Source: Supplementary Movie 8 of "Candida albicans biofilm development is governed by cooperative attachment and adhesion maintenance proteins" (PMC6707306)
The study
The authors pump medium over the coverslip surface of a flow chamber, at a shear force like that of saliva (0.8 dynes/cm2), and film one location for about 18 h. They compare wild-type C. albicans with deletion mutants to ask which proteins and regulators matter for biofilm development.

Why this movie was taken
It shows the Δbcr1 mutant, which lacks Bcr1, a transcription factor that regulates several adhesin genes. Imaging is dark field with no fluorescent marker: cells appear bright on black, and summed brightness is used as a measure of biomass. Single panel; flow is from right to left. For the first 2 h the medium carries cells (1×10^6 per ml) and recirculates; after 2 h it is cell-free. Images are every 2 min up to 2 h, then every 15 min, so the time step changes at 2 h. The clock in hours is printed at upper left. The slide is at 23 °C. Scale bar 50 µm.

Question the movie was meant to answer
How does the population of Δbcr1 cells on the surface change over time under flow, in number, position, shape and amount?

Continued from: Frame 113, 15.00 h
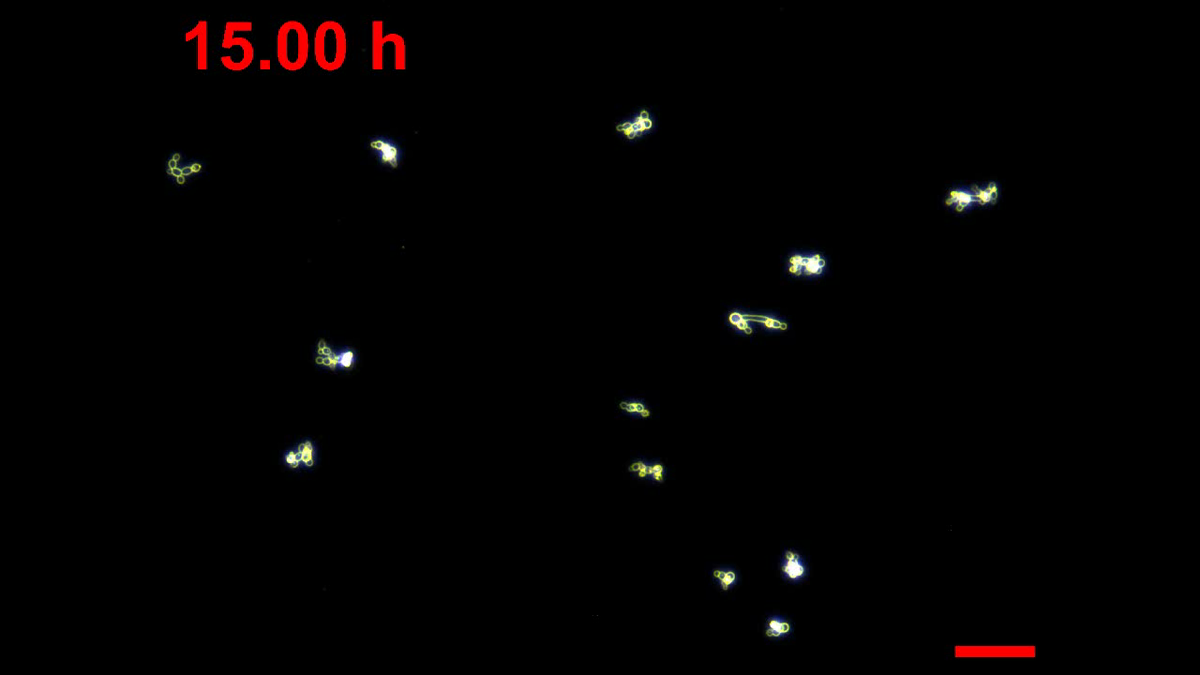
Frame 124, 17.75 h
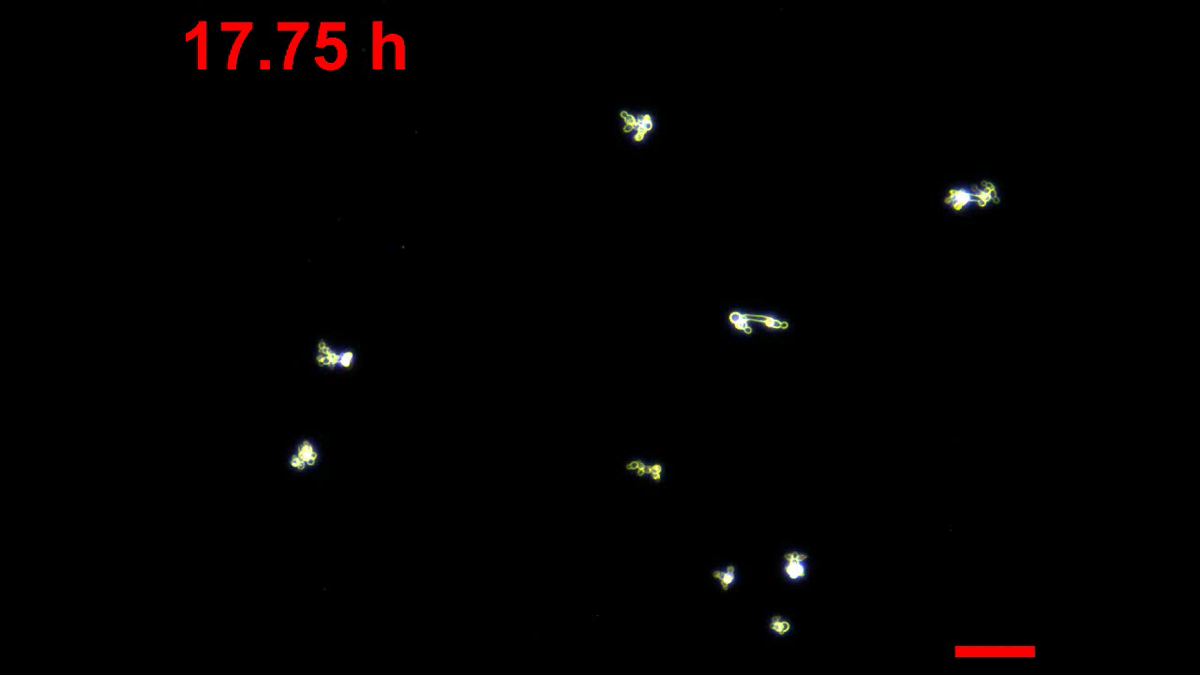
Shear is still removing Δbcr1 cells late in the run, cutting 13 groups to nine. A dense clump upstream of the long filament goes by 15.25 h. The other twelve then hold for more than an hour and a half before losses resume one at a time: the clump below the clock by 17.00 h, the open branched group downstream of it by 17.50 h and a small central chain by 17.75 h. This weakens my idea that only well-anchored groups remained. The branched group was still in place at 17.25 h, after the clump had gone, so a collision with that clump does not explain its loss; each anchor more likely failed separately.

Contacts loosen before some losses: the central chain shifts its downstream end by 16.00 h, well before leaving. The upper-centre group also rearranges then, but holds and gains cells or stacking, while the lowest group loses its bright part by 15.50 h. The long filament barely changes. Groups that stay put now gain only about 4% in covered area per hour, so spread has nearly stopped, although stacking hides some growth.

From a peak in the low 90s, about 90% of groups are gone. Δbcr1 cells can land, bud and filament, so durable anchorage appears limiting, probably through missing Bcr1-controlled adhesins; the wild-type comparison must test that.

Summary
Surface biomass reflects arrival plus growth minus detachment. While seeded medium flowed, Δbcr1 yeast landed singly and as ready-made clumps, and attached cells captured more. Three groups at 0.10 h became about 75 by 1.70 h, with a dense heap near the clock, and peaked in the low 90s around 2.0–2.25 h. These jumps were too fast for division.

Narrow tubes were lengthening by 1.70 h, and later many filaments looked pseudohyphal. Once the cell supply stopped at 2 h, groups began to leave, but those that stayed put grew about 20% per hour in covered area, so total cover still rose until 3.25 h. Loss then outpaced growth. Clumps folded, slid, pivoted about single contacts, shed pieces or left whole, and some fragments relodged downstream. The middle heap broke away by 5.75 h and the largest between 8.25 and 8.50 h.

Groups fell to about 32 by 9.50 h, 13 by 15.00 h and nine at 17.75 h. Survivors kept budding, ever more slowly, without forming a spreading layer. Growth and cohesion therefore persist without Bcr1, while retention on the glass fails, probably for want of Bcr1-dependent adhesins.

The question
Number rises to the low 90s of groups around 2.25 h, then falls about 90%. Position is unstable: groups pivot, slip and relodge before leaving, though the long central filament holds from 1.90 h to the end. Shape goes from round yeast (0.10 h) to tubes (1.70 and 4.75 h), pinched filaments (7.50 h) and compact budding clusters (17.75 h). Amount lags number: summed brightness peaks at 3.00 h, is still about 85% of that at 4.75 h, recovers slightly between 7.50 and 8.25 h, drops by about 18% when the largest heap goes, and ends near 18% of its peak. Covered area ends near 15% of its own.

The movie answers number, position and shape clearly. Amount is less exact, because stacked heaps saturate and are underestimated. In the wild-type movie filmed the same way, spreading colonies cover about 20 times more glass at 17.75 h, so failure to build a layer belongs to the mutant, although that field jumps after 2.50 h and only the endpoints compare safely. The Δefg1 movie ends as bare as this one, so such a collapse is not unique to loss of Bcr1, and no movie here assigns it to particular adhesins.

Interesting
1. Early tubes point upstream: 26 of 28 lone elongated cells at 2.25 h, but only about half by 4.75 h. A sticky tube tip might hold while flow swings the yeast body downstream. One such pivot was seen around 5.50 h, but other cells pivoted about the yeast end, so confidence is moderate. On plasma-coated catheter material, upstream-pointing germ tubes depended on Als3 [PMC7595616]; if Δbcr1 cells make little Als3, another tip adhesin may act here. Second-scale imaging, flow reversal and adhesin labelling could test it.

2. Filaments stop extending and survivors bud instead. The long central filament grows from about 19 to 30 µm between 1.90 and 4.75 h, then adds only about 8 µm by 17.75 h, mostly as buds. Temperature may be part of the cause, since wild-type colonies in a similar room-temperature chamber are mainly budding yeast [PMC5715965]. I am fairly sure of the change, but not its cause; compare 37 °C, with a hyphal-gene reporter.

3. Clumps seem to hang on few anchors: several leave whole or shrink to a few cells that hold. At 1.60 h a captured heap left while its founding chain stayed. Each captured or daughter cell may add drag without adding contact. I am moderately confident, since contacts are not visible and collisions could contribute. Interference reflection imaging with stepped shear could count contacts and measure strength.

